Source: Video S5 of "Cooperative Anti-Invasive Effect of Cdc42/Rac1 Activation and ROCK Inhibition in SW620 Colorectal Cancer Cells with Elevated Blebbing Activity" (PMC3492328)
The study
The authors compare human colorectal cell lines for invasion through Matrigel and for the activity of the Rho GTPases RhoA, Rac1 and Cdc42 and the kinase ROCK. They then test PDGF (used to act on Cdc42 and Rac1) and Y27632 (a ROCK inhibitor).

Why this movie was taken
It is the untreated control for SW620, a line established from a metastatic site of colorectal adenocarcinoma. Matching movies show HCT116 and SW480 cells, and each line after PDGF plus Y27632. Single panel, differential interference contrast (DIC), greyscale, no fluorescent marker; light and dark edges are optical relief, not a label. Cells were kept at 37°C with CO2. The caption says one picture every 3 s for 20 min, but the file has 101 frames, so it is unclear whether frames were skipped or the clip is shorter (about 5 min at 3 s). No clock or scale bar in the frames shown.

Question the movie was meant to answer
What shape do untreated SW620 cells have, and how do their outline and surface behave over time?

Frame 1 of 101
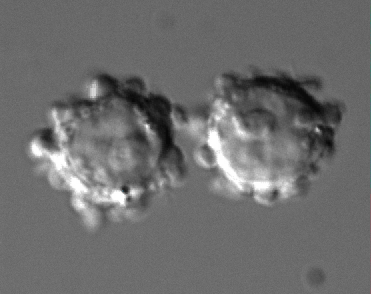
Two SW620 cells sit side by side, both rounded and studded around their rims with spherical bulges, the form expected of amoeboid, blebbing cells rather than flattened ones crawling on a lamellipodium. Neither shows a broad, thin sheet or a single leading edge. Some protrusions are smooth, rounded knobs, while the right-hand cell also carries finer, more irregular projections along part of its margin. The cell bodies stay nearly round beneath them, which fits a cortex under tension all around.

In other blebbing cells, RhoA activates ROCK, which raises myosin II activity and tightens the actin cortex. The resulting pressure pushes membrane out where it detaches from the cortex or the cortex breaks; actin and myosin then reassemble beneath the bulge and pull it back, typically within a minute or two. Rac1 and Cdc42 instead favour actin-driven sheets and spikes. This untreated control sets the baseline for shifting that balance with PDGF and Y27632.

One frame cannot show whether these bulges are cycling. Dying or loosely attached cells can also round up and bleb, but both bodies look intact, without obvious fragmentation. Repeated growth and retraction at changing sites would support active contractility, though DIC cannot reveal ROCK activity directly.

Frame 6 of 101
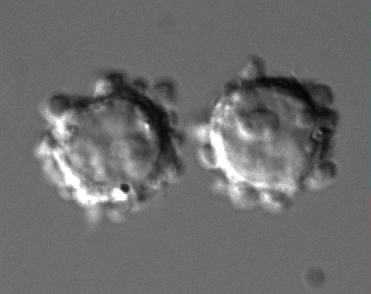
Both cells are actively cycling blebs, which supports the contractile reading. The right-hand cell throws out a knob on its upper margin and another on its lower right flank, each within a single frame interval, then holds them; a further bulge opens along its lower edge at the end. The left-hand cell shrinks its large outer-side bleb gradually over several frames while a new one swells just above it.

Fast expansion and slower withdrawal are what pressure-driven blebs show in other cells: cytoplasm rushes into membrane freed from the cortex, and retraction waits for actin and myosin to rebuild beneath it. The finer projections on the right-hand cell may therefore be crumpled, retracting blebs rather than Cdc42-type spikes, since rounded knobs now occupy part of that margin.

Neither body moves appreciably or fragments, so new blebs around the rim are not yet producing net movement. Ongoing retraction argues against simple passive swelling, but apoptotic cells can also bleb dynamically.

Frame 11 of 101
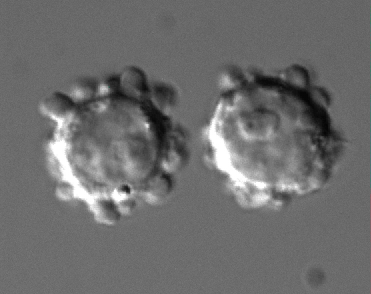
Both SW620 cells keep replacing old blebs with new ones while their bodies stay round and in place, so cortical contractility seems to act around the whole rim without a stable front. The left-hand cell throws out a large smooth bleb on its upper margin in the last frame interval, and others swell along its lower edge over two or three frames. Meanwhile, the bulges along its outer flank sink back. Pressure probably finds whichever patch of membrane is weakly held at that moment, while rebuilt cortex pulls earlier blebs in.

The right-hand cell shows what withdrawal looks like: the knob on its lower right flank shrinks as that margin becomes wrinkled and finely pointed. This strengthens the idea that its irregular projections are folded membrane over retracting blebs, although one thin spike there could be a filopodium or retraction fibre. Its upper knob also shrinks while a neighbouring one grows.

Neither cell forms a lamellipodium or breaks up.

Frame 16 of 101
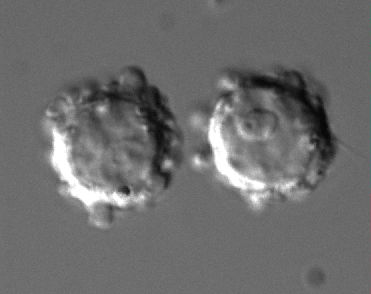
The left-hand cell shifts into a phase dominated by withdrawal: blebs on its upper outer shoulder and the flank facing its neighbour lose their smooth domes and become small, wrinkled folds, while its lower knobs shrink. The shoulder bleb crumples quickly, mostly within one frame interval. In models of bleb retraction, the membrane wrinkles when the rebuilt cortex beneath it shrinks faster than the membrane itself (PMC4632591), which probably explains the folds. Its large upper and lowest blebs remain, so neighbouring blebs keep partly independent timing.

The right-hand cell also draws in its upper and lower blebs, but sends out two new knobs on the side facing the left-hand cell, one after the other. Pressure therefore still finds new weak sites.

Its spike now appears as a long, straight thread reaching beyond the former margin. That makes it distinct from folded bleb membrane: a filopodium or a retraction fibre coming into focus. Neither cell moves appreciably.

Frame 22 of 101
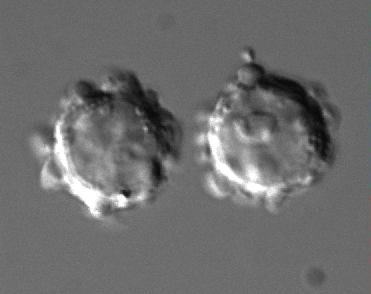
The left-hand cell swings back from withdrawal to expansion, so its quiet spell was a passing phase and the cortex remains under pressure. Its outer flank, free of a large bleb at first, releases one that appears in a single frame interval, nearly reaches full size in the next, then holds; a second emerges just above it at the end. A knob also rises beside the crumpled shoulder, while the long-lived upper bleb becomes wrinkled and the lowest one shrinks. Freshly rebuilt cortex probably resists pressure where blebs have just retracted, diverting it to weaker attachments nearby.

The right-hand cell draws its two facing knobs gradually down to low stubs as a new upper bleb swells over about two intervals and another opens on its lower inner flank. The tiny sphere above the upper bleb drifted in from outside, so it is not a fragment pinching off. The thread shortens and vanishes; retraction or loss of focus could explain that.

Both bodies stay intact and in place.

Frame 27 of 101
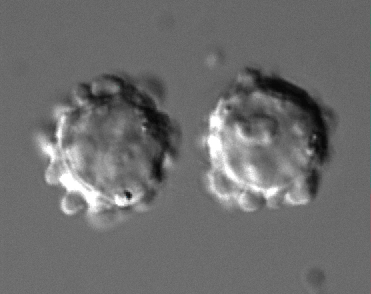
The right-hand cell now concentrates its blebbing along its lower margin. A bleb opens on its lower outer side within about one frame interval, another follows just above it, and by the end a round knob fills the gap beside the broadening lower inner bleb. Its upper bleb meanwhile shrinks into a low, uneven fold. Cortex-membrane attachment has probably weakened locally there, and one detachment may make neighbouring ones easier. Clustered blebs can become a leading edge in migrating amoeboid cells, but this cell does not advance.

The left-hand cell remains less polarised. A bleb on its lower outer margin starts small, reaches nearly full size by the next frame, then holds, while its older neighbour slowly narrows. Blurred bulges also emerge at its base and on the shoulder facing its neighbour, probably from membrane above or below the focal plane, so blebbing is not confined to the visible rim.

The tiny sphere drifts away from the right-hand cell, supporting its reading as a free particle.

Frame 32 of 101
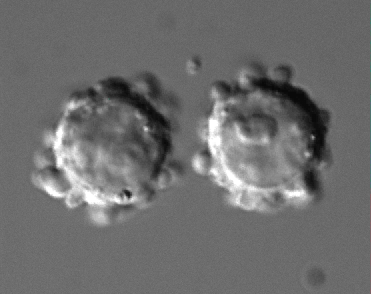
The right-hand cell moves its blebbing from the lower margin to the upper one, so the cluster seen earlier was a passing weak zone rather than a developing front. Its lower knobs collapse into a wrinkled fringe while a knob grows on the far side of the top over about two intervals. One on the shoulder facing its neighbour follows, then a swelling between them, and finally a round knob comes up lower on the facing flank.

The left-hand cell releases a large bleb on its lower outer flank within a single interval, almost exactly where an older bleb had just crumpled. That weakens my suggestion that freshly rebuilt cortex resists pressure: this patch was probably still poorly attached or had torn again as myosin pulled on it. The neighbouring knob keeps shrinking gradually, so the pressure release stays local.

Both bodies remain round, intact and essentially stationary, with no lamellipodium.

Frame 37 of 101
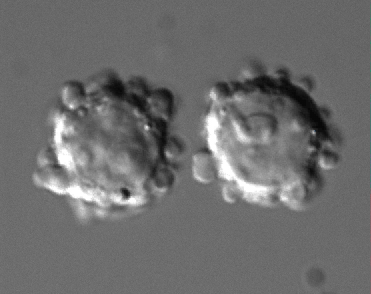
Both cells enter another burst of expansion at scattered sites, so tension and pressure still act around the whole rim. The left-hand cell releases a knob on its upper outer shoulder within one interval; it fills out over the next two, then holds. It later pushes out a large bleb on the upper shoulder facing its neighbour. Its small lower outer knob disappears beside a larger bleb that persists, again showing local timing. At its base, a blurred bulge spreads sideways into a low, smooth-edged shelf, then narrows again within about three intervals. This is the nearest thing to a sheet here, but its brevity and blur fit a broad bleb outside the focal plane better than a lamellipodium.

The right-hand cell enlarges its facing bleb in a single interval, then holds it almost unchanged. Its slightly squared outline may mean that new cortex is stiffening parts of the membrane, though DIC cannot show actin. The wrinkled lower fringe is drawn in before new knobs open at both ends, while another grows on the outer flank and an older upper knob shrinks. Blebbing thus leaves the upper cluster without establishing a front.

Neither cell advances or fragments.

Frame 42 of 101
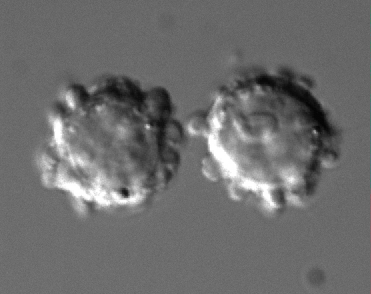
The right-hand cell shows both halves of the bleb cycle on one flank. Its large squared bleb facing the neighbour slowly narrows and sinks, as expected if actin and myosin are rebuilding beneath it. Meanwhile, a new knob emerges just above within a single interval, enlarges over the next, and ends on a narrower neck. Cytoplasm probably enters through a small gap in cortex attachment while the surrounding cortex still holds. Another bleb appears along the lower margin in the same interval as this knob and then extends, while the knob on the upper facing shoulder collapses into low folds.

The left-hand cell withdraws its large lower outer bleb, which loses its smooth outline and crumples, but swells a rounded bleb on the flank facing its neighbour. The two cells' blebs nearly meet without either body advancing, so there is no evidence that they are reaching toward each other or that contact triggered them. Scattered, locally timed cycling without a lasting front continues.

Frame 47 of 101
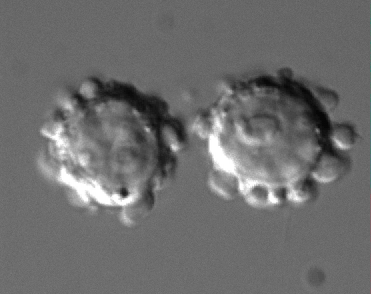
The right-hand cell releases a rapid series of blebs along its outer flank, where membrane attachment has probably weakened locally. A large one on the lower outer flank appears within a single interval, as another rises higher up. Between them a thin thread comes into view first, then a knob balloons at its base and fills out with the thread still projecting from its tip. Pressure has probably lifted the membrane around an existing filopodium or retraction fibre, so thread and bleb are separate structures sharing one patch. A second, faint thread extends below the cell.

On its side facing the neighbour, the narrow-necked knob crumples, and the squared bleb sinks almost completely before a larger one bursts out close by in the last interval. This again suggests that recent retraction does not protect a patch.

The left-hand cell extends a basal bleb over about two intervals and an upper outer knob, while its bleb on the upper facing shoulder collapses. Neither cell advances or fragments.

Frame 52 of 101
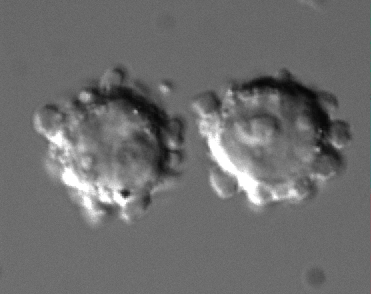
The two cells are now in opposite phases, so cortical tension seems to be released locally in each rather than by a shared cue. The left-hand cell is expanding: a top bleb and a basal one appear within the same interval, then a larger bleb bursts from its upper outer flank in the next, fills out over one more and holds. Its older upper knob and facing bleb shrink meanwhile, while a small knob opens just below the latter. A blurred streak off its lower facing flank could be an out-of-focus fibre or bleb.

The right-hand cell mostly withdraws. Its basal knobs flatten into a low fringe and its lower outer bleb sinks, probably as actomyosin rebuilds beneath them. The exception is a facing-shoulder knob that swells over about two intervals, then becomes squared. The thread on its outer bleb shortens, and the one below fades, perhaps from focus.

The small sphere between the cells drifts in from outside, so it is not a shed bleb from this interval. Both bodies remain round and in place.

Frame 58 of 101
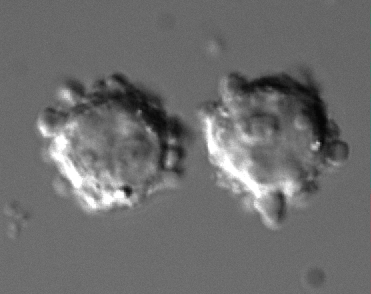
The two cells swap phases: the right-hand cell turns from withdrawal to expansion while the left-hand cell draws much of its lower margin in. This fits independent local cycles of pressure release and cortex repair better than a fixed difference between the cells.

The right-hand cell starts a bleb in its flattened basal fringe, enlarges it sharply in the next interval, then holds it. Its tapered shape suggests that part of the membrane remains tethered or stiffened. A rounded knob grows on the outer flank as the lower outer bleb sinks, and another bursts from the upper facing shoulder in the last interval. The lower facing bleb crumples into fine folds, probably as actomyosin rebuilds beneath it.

The left-hand cell retracts its basal blebs gradually, leaving a smoother edge, yet releases an upper outer-shoulder knob within one interval. Its blurred streak persists as a drawn-out extension from the flank, more like a fibre or membrane fold than a cycling bleb.

Both bodies remain intact and in place.

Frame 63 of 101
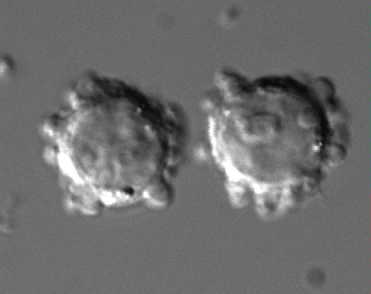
The left-hand cell returns to expansion along the lower margin it had just drawn in, so that quiet edge was still under pressure. A bleb opens on its lower outer flank within one interval, then quickly wrinkles into folds. Later, a large smooth bleb bursts from the lower facing flank in a single interval and holds. It replaces the drawn-out streak, which favours a loose membrane fold there over the fibre I considered; unfolding could have supplied some of the new bleb's surface. Its upper outer knobs shrink meanwhile, probably as actomyosin rebuilds beneath them.

The right-hand cell releases an upper outer bleb in one interval and keeps it, while the membrane below swells more gradually. Its tapered basal bleb shortens and becomes uneven as a separate knob grows beside it, and its upper facing bleb narrows to a wrinkled point. The blurred spot between the cells could be an out-of-focus bleb or a particle.

Neither cell forms a lasting front or advances.

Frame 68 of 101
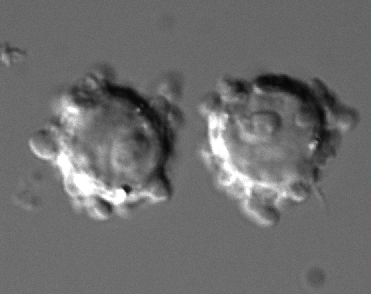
Both cells reload patches that had just withdrawn, and folded membrane probably supplies part of the new bleb surface. On the left-hand cell's outer flank, two shrunken knobs linger, then one large smooth bleb replaces them within a single interval and holds. The right-hand cell does the same at its base: the uneven tapered bleb sinks over about three intervals, then a long bleb bursts from that region in one. Slow retraction followed by sudden release fits myosin-generated pressure reopening weak cortex attachment, though DIC cannot show the cortex.

Withdrawal continues alongside. The left-hand cell's lower facing bleb narrows to a point as a knob swells along its base, and the right-hand cell's upper outer bleb crumples before a knob emerges just below it. The blurred spot between the cells merges into the right-hand cell's facing rim, favouring an out-of-focus bleb over a particle. A separate thin thread on its lower outer flank bends and swings without ballooning at its base, as a flexible filopodium or loose retraction fibre might.

Neither cell advances or fragments.

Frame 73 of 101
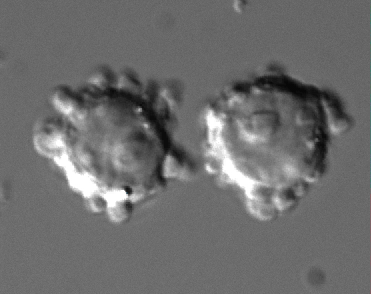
The left-hand cell opens new blebs around most of its rim while the right-hand cell mainly withdraws, so the two remain out of step. On the left-hand cell's flank facing its neighbour, a small knob emerges just above the old pointed bleb, lengthens over two intervals into a tapered, cone-like protrusion, then holds. Its stepwise growth and shape suggest that attached or stiff membrane limits part of it. An actin-driven protrusion is possible, but its smooth, broad base favours a constrained bleb. The upper outer shoulder also swells over about two intervals, whereas the outer flank and base each release a bleb in the last interval, the outer one over a bleb that had not yet retracted: pressure can reopen a site before repair finishes.

The old pointed bleb sinks, leaving a thin line that could be a fold or retraction fibre.

The right-hand cell shortens its long basal bleb as a neighbouring knob swells, and its ragged outer fringe and facing-shoulder knobs are largely drawn in, probably by rebuilt actomyosin. Its thread disappears. Neither body advances.

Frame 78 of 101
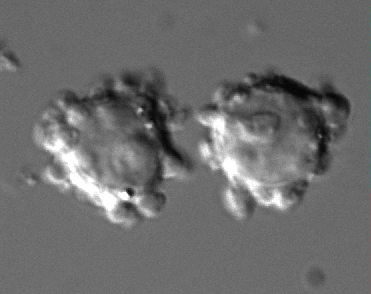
The right-hand cell swings from withdrawal into expansion while the left-hand cell keeps opening blebs, so their phases now overlap, as independent cycles would allow. Its older basal blebs flatten, probably as actomyosin rebuilds beneath them, and a new bleb comes up blurred beside them on the lower facing flank, then sharpens and lengthens in the next interval. That may mean it first bulged outside the focal plane. A dome bursts from its upper outer flank in one interval and holds, whereas the facing shoulder extends a pointed knob more slowly, perhaps because part of its membrane stays tethered.

The left-hand cell loses its thin basal line one interval before a round knob opens there, which leaves fold or retraction fibre undecided. Its large outer bleb wrinkles, but the cone-shaped protrusion keeps its length while the facing margin above it straightens into one ridge running to the cone's tip. The body becomes angular on that side, as if membrane and cortex were stretched taut between shoulder and tip. This persistence suggests a stiffened base or internal actin, so an actin-driven origin deserves more weight than I gave it.

The beaded fragments beside its outer flank drift in from outside. Both bodies stay in place.

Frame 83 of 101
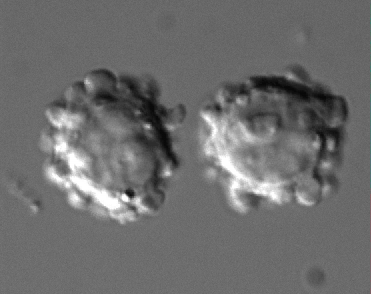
The left-hand cell shifts its expansion from the outer flank to the upper outer shoulder, while the right-hand cell opens a row of blebs down its outer side. Pressure still finds new weak patches rather than settling at one front. On the left-hand cell's shoulder, a round bleb appears within one interval and a larger one beside it in the next; the second fills out, then holds. The big wrinkled outer bleb sinks meanwhile, probably as rebuilt actomyosin draws it in.

The right-hand cell raises outer-flank knobs in succession, then a round bleb on its lower outer margin and a small, blurred one on top. Its upper outer bleb becomes squared and its basal bleb shortens and hollows, suggesting uneven stiffening or tethering during withdrawal.

The left-hand cell's cone-shaped protrusion now shortens steadily. My argument for internal actin from its persistence is therefore weaker: a slow, constrained bleb fits as well. Both bodies remain round and in place.

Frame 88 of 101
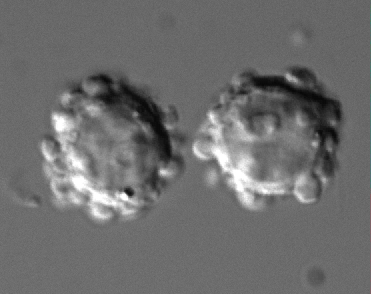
The right-hand cell moves its expansion to the side facing its neighbour while its outer flank withdraws, so the row of blebs there was another short-lived weak zone. A blurred swelling on the facing flank becomes a distinct round bleb in the next interval, then holds. Meanwhile, the outer knobs merge into a low, uneven fringe and the squared bleb shrinks, probably as actomyosin rebuilds beneath them. The round lower outer bleb hardly changes, so neighbouring patches still repair on separate schedules. The blurred bleb on top becomes larger and sharper, by growth, a shift into focus or both. A long, faint thread also appears off the outer flank.

The left-hand cell likewise redirects its blebbing: a basal bleb appears within one interval, and in the next a round bleb opens on the lower facing flank, before its large upper-shoulder bleb collapses. The facing bleb opens right over the stub left by the cone, whose withdrawal lets the facing margin curve again. A patch that had just carried a protrusion therefore gives way quickly, which suits a constrained bleb on weakly attached membrane, though actin inside the cone cannot be excluded.

Both bodies stay intact, without advancing.

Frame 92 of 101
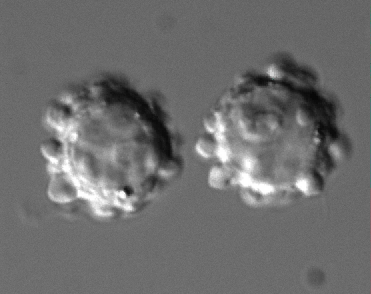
Both cells reopen patches that had been withdrawing, so pressure and repair still cycle locally. On its lower outer flank, the left-hand cell releases a bleb from a wrinkled fringe within one interval. The bleb fills out over the next and then holds as a smooth dome, probably using some of the folded membrane. A knob on the upper outer shoulder swells more gradually, while the top, basal and upper facing blebs sink into low folds.

The right-hand cell expands on several sides. A blurred spot that looked detached, just below its facing bleb, sharpens, enlarges and joins the body by a narrow neck. It was therefore an attached bleb partly outside the focal plane, not a particle or shed fragment. A swelling also emerges on the outer flank, the basal bleb broadens, and a new bleb opens on top in the last two intervals. Withdrawal runs alongside: the squared upper outer bleb dissolves into a ragged fringe, the older bleb on top crumples into folds next to the new one, and the round lower outer bleb narrows and becomes uneven, probably as actomyosin rebuilds beneath them.

Both bodies remain round and in place.

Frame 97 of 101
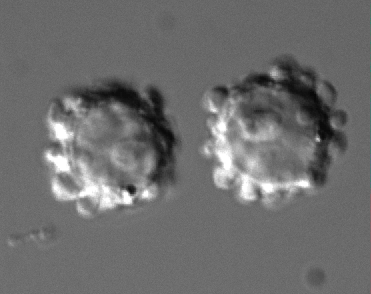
The right-hand cell turns strongly to expansion on its upper half while withdrawing its lower outer margin, so blebbing still relocates rather than building a front. A round bleb appears on its upper facing shoulder within one interval, then enlarges; two more open in sequence down its upper outer flank. The facing bleb shrinks to a small knob, and the lower outer one sinks nearly flush, probably as actomyosin rebuilds beneath them. At the base, a separate knob bulges beside the broad bleb as that narrows, suggesting a fresh local detachment.

The left-hand cell mixes both phases. A basal bleb opens mainly within one interval and then holds, while the upper facing flank extends a knob more gradually. Its lower facing bleb disappears, its mid-outer knob crumples, and the smooth lower outer dome, steady for several frames, only now becomes squat and uneven. That pause before withdrawal fits the time needed to reassemble cortex. A ring over the cell body sharpens where a similar ring showed earlier in the movie, so it is probably an internal structure such as a nucleolus returning to focus, not a bleb on the upper surface.

Neither cell advances or fragments.

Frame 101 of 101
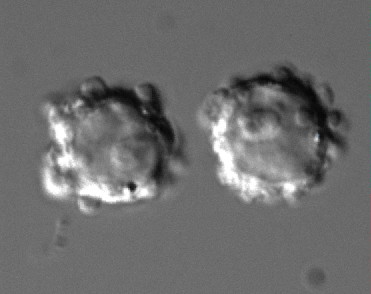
The right-hand cell turns to widespread withdrawal. Its separate basal knobs and the lower knob facing its neighbour collapse into a low, wrinkled fringe, and the upper outer blebs shrink, probably as actomyosin rebuilds beneath them. The upper facing bleb instead broadens while losing its smooth dome, perhaps by folding, partly by leaving focus. On the outer flank, a knob narrows to a thin, pointed projection, again suggesting crumpled membrane, although a retraction fibre is possible.

The left-hand cell keeps releasing pressure: a top bleb opens mainly within one interval and then holds, and the upper facing knob rounds up more gradually. Its upper outer blebs crumple meanwhile. The ring over its body stays visible at one spot while the rim changes around it, as an internal structure such as a nucleolus would.

To the end, these two untreated SW620 cells stay rounded, intact and in place, with recurrent blebs and no lamellipodium or lasting front. That fits contractile, amoeboid-type behaviour, but blebbing alone produces no migration here. In other SW620 cultures, Y27632 alone sharply reduces the number of blebbing cells (PMC3283740), so ROCK is a likely driver, though this movie cannot show it and the matched treatment adds PDGF as well.

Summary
Two rounded SW620 cells keep pushing out and withdrawing blebs from the first frame to the last. In other blebbing cells, myosin II tension on the actin cortex drives cytoplasm into weakly attached membrane, and a cortex rebuilt beneath the bleb pulls it back. The movie fits this: many blebs appear within one or two frame intervals, hold, then wrinkle and sink, with about nine or ten frames from opening to half-withdrawn. Large jumps of the outline are mostly outward.

Times assume 3 s per frame; if the clip spans 20 min, multiply by four. The longer interval is more likely: it puts bleb life near 2 min, close to the 10–30 s expansion and 1–2 min retraction reported elsewhere (PMC4632591), whereas 3 s would make it about 30 s. Withdrawal dominates the left cell near frame 16 (45 s), then expansion returns by frame 22 (63 s). The right cell clusters blebs along its lower margin at frame 27 (78 s), but relocates them by frame 32 (93 s). Whole-cell phases appear opposite near frame 52 (153 s) and overlap by frame 78 (231 s); over the movie the two outlines change independently. Much of the right cell's rim withdraws by frame 101 (300 s) while the left still opens blebs. Neither body advances or fragments.

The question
Untreated SW620 cells here are rounded, with irregular rims of rounded blebs and wrinkled folds (frames 1, 27, 52, 78, 101). Their surface is continually remodelled: blebs expand quickly, retract more slowly and open all around the rim without a lasting front or lamellipodium (frames 27–32, 47–52, 63–68). Exceptions are a few thin threads, which recur on the right cell (frames 11–18, 43–52, 60–72, 85–90), a brief basal shelf on the left cell (frames 33–36), and a cone that makes its facing side angular for a while (frames 74–80).

The movie answers the shape and surface question clearly for these two cells, but only partly for the line. In the study's other untreated SW620 field, about half of the six rounded cells bleb at the start and the rest are smooth. Another group found roughly 40% blebbing and 40% spindle-shaped SW620 cells on uncoated dishes (PMC3283740). That work also found blebbing reduced by Y27632 without caspase 3 cleavage, which makes ROCK-driven, non-apoptotic blebbing likely here. This movie itself does not show invasion, migration or ROCK dependence, and intact bodies do not fully exclude stress.

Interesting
1. The cells often reopen patches that have just withdrawn (left cell, frames 27–32, 86–87 and 88–92; right cell, 63–68). The reuse is real, but it does not consistently exceed chance: compared with equally low patches elsewhere on the rim, sites of new blebs had recently retracted no more in the left cell and at most slightly more in the right. Recent retraction therefore neither clearly protects a patch nor clearly marks it. Actin, myosin and ezrin reporters could show what does.

2. The left cell extends a cone-shaped protrusion in about two intervals (frames 70–72), as fast as many blebs, keeps it through about frame 79, then shortens it, and a new bleb opens over its stub (frames 86–87). It could be a tethered bleb or actin-driven; the fast start and the reopening make me lean toward the bleb, while its long hold and the taut margin beside it leave actin possible. Live actin and membrane labels would show whether actin fills it from the start or arrives after expansion.

3. The right cell inflates a bleb around the base of a thread (frames 43–47). Filopodia or retraction fibres may mark weak attachment sites, but another thread (frames 60–72) bends and swings without ballooning, so coincidence is possible. Three-dimensional imaging with actin and membrane labels could measure how often blebs start at threads.

